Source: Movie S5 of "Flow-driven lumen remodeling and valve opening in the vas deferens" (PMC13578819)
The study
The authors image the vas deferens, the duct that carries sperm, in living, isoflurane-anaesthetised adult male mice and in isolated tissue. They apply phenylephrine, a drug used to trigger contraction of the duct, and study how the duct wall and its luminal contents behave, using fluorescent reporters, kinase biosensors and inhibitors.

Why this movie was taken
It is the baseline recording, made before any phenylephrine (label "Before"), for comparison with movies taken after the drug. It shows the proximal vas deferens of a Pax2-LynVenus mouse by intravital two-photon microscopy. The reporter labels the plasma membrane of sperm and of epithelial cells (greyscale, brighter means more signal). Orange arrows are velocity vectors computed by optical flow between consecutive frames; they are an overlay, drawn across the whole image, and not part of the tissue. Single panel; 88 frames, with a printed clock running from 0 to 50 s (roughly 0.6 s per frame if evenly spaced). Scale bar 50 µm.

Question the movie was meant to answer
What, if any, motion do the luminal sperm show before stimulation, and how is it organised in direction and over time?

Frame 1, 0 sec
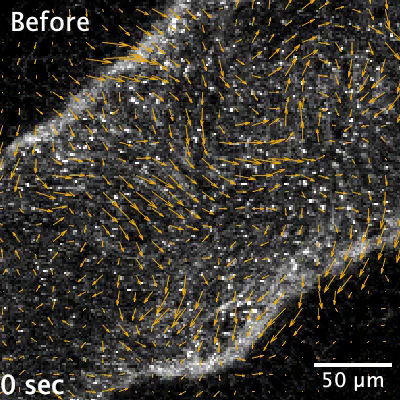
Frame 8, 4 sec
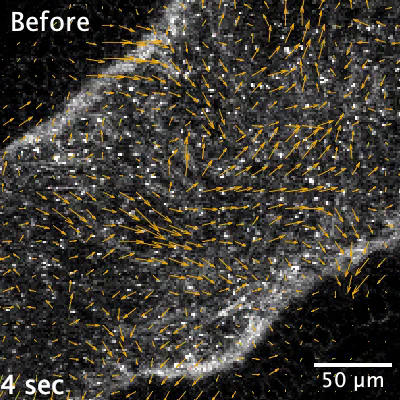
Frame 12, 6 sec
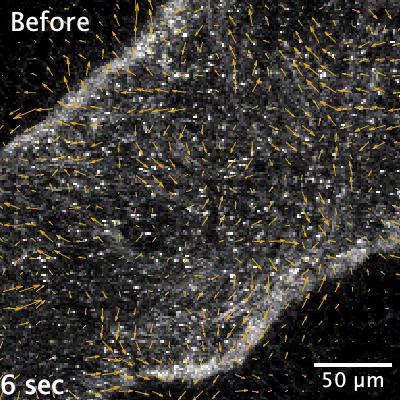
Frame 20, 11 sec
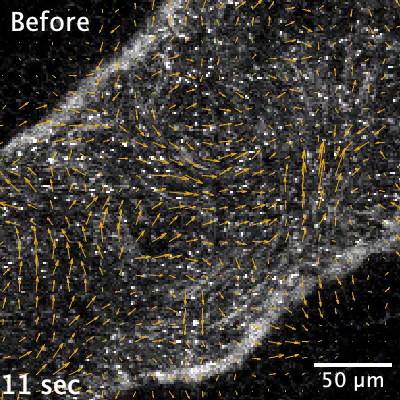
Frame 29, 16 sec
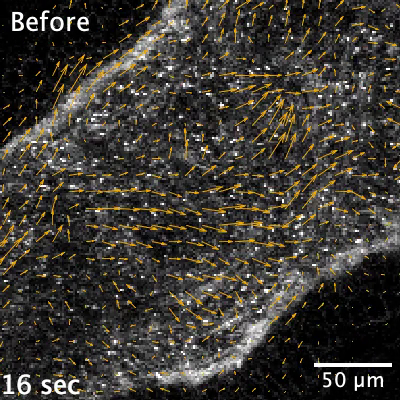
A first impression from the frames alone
Undrugged luminal contents creep one way along a persistent curved path without any visible squeeze. Frames: the central texture keeps advancing at about 1 to 2 µm/s along the same path (up the left side, across, then along the duct). Faint strands are carried about 30 µm over most of the recording. It slows, for example near 7, 12, 32 and 42 s, but does not run backward over windows of about 2 s. The lumen does not narrow beyond a few micrometres. Established: stored sperm are generally held nearly quiescent, and bulk transport in this duct is normally attributed to smooth-muscle contraction. Inference: the resting store is being stirred or slowly fed by something other than a visible contraction. Candidates are weak collective beating, residual inflow from the epididymis, or a small pressure difference. Net delivery along the duct is not shown by one optical section.

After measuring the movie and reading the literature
Resting sperm creep one way, mid-duct
In one 50-second recording made before any drug, the sperm packed in a mouse's sperm duct crept steadily one way in a curved central stream at about one thousandth of a millimetre per second, while the walls hardly moved and the duct did not narrow.

The cause was not tested, and this is one movie of one animal. Within it, the sperm in this stretch of vas deferens are not still before the drug. With the arrow overlay removed and noise averaged out, the lumen contains a curved stream that rises on the left, crosses the middle and leaves toward the upper right. The centre moves at about 1.05 µm/s and the downstream part at about 1.36 µm/s. None of the three regions followed ever moved backward in 50 s. The path is broadly the same in each third, though the downstream part turns somewhat and speeds up.

The motion is real. Wall speed along the duct averages about zero, and the stream remains when wall motion is subtracted. Odd and even frames agree, pairs that should show no motion show almost none, and an injected shift is recovered. The tissue does not narrow: its outer width ends about 2 µm wider than it began. One correction to the first reader: at the centre, the apparent slow phases are largely whole-frame jitter.

The paper reports this motion but reads it differently: sperm move collectively in multiple directions, reflecting their own motility. Its flow came from consecutive frames, where true motion is only about one pixel. Directions do differ from place to place, and spatial order stayed modest however much I averaged. But each place largely keeps its direction: median persistence over 53 windows is 0.62 from single pairs and 0.92 after averaging. The plotted traces, Fig. 2B′ with N = 3, could not be opened, so they may already show this.

Two drivers are nearly level. Slow carriage by inflow or a small upstream pressure is slightly favoured (about 40%): the stream runs the same way on screen as the drug-driven one, which is about fifteen times faster, and its speed is of the order that daily sperm output would need (with my assumed sperm density and lumen size). Handling could equally supply the pressure. Collective swimming is close behind (about 38%): contents near the walls move across the duct or slightly backward, an early swirl-shaped texture is visible, and dense semen in a ring can turn one way by itself, though faster. Distant muscle activity is less likely (about 17%), and a slow resting cycle is not excluded.

Against simple through-flow, speed rises along the field, so material enters from outside the plane; net delivery is not shown, and the distal duct is described as motionless. Focus drift was argued against but not tested with a z-stack. The decisive test is the same resting recording in immotile-sperm mutants, with the epididymis undisturbed or clamped.

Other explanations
1. Collective stirring by the sperm's own swimming, the paper's explanation: about 38%, nearly as likely. For: strong shear, curved and transverse paths, slight near-wall counter-motion, an early swirl-shaped texture. Confined ram semen can turn one way stably (PMC5095218). Against: about 1 µm/s is far below the individual swimming speeds of about 100-200 µm/s tabulated there, and directions persist. Beating cannot be resolved at 0.57 s per frame.
2. Slow muscle contraction or relaxation outside the 256 µm field: about 17%. For: width drifts by a few µm. Against: no reversal in 50 s, whereas drug-driven cycles of about 23 s reverse in S7. A slower resting cycle is not excluded.
3. Drift, focus or registration artefact: about 5%. Rigid drift is excluded by wall subtraction. Focus drift through tilted strands is argued against, not tested: outer edges end within 2 µm and near-wall zones do not advance along the duct.
4. Noise or the overlay: excluded by the controls in a check.

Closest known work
Nearest: PMC13578819 (opened; source paper). Same movie and same resting motion. Left as new: that in this one movie the motion keeps its local direction for 50 s and forms a one-way stream of about 1 µm/s in the wall frame.
PMC11278975 (opened in passages; Lee, Hinton & Hirashima 2023 review): source-sink one-way luminal flow through the epididymis on day-to-week scales. Same: slow one-way flow is expected. Differs: epididymis, not a seconds-scale recording in the vas deferens.
PMC5095218 (opened in passages; Creppy 2016): spontaneous stable rotation of concentrated semen in a ring. Same: a confined dense suspension can move one way by itself. Differs: ram semen in a chip, faster, closed loop.
PMC3749770 (opened in passages; vas deferens review 2013): smooth-muscle control, possible pacemaker cells; the passages read did not address resting luminal flow.
PMC3963912 and PMC7840184 (abstract openings only): contractions of the epididymal duct and of the seminiferous tubule wall, the latter driving sperm transport.

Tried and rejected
- The printed arrows as evidence: drawn from consecutive frames, where true motion is only about 1 px; masked and not used.
- Slow phases as pulsing flow: largely shared with the walls at jet centre.
- A regular wall rhythm: 5-6 s bumps by eye, but the spectral peak came out at 21 s; no rhythm claimed.
- Order parameter rising steadily with averaging: came out against (0.47, 0.60, 0.52), because windows in different places point in different ways.
- Absence of whirlpools: not claimed; not measured, and a swirl-shaped texture is visible early.
- S12 shows muscle and S11 starts 5 s after the drug in the distal duct; neither helps.
- Nine literature searches found no resting flow measurement in the vas deferens other than the source paper; they cover only openly licensed titles and abstracts.

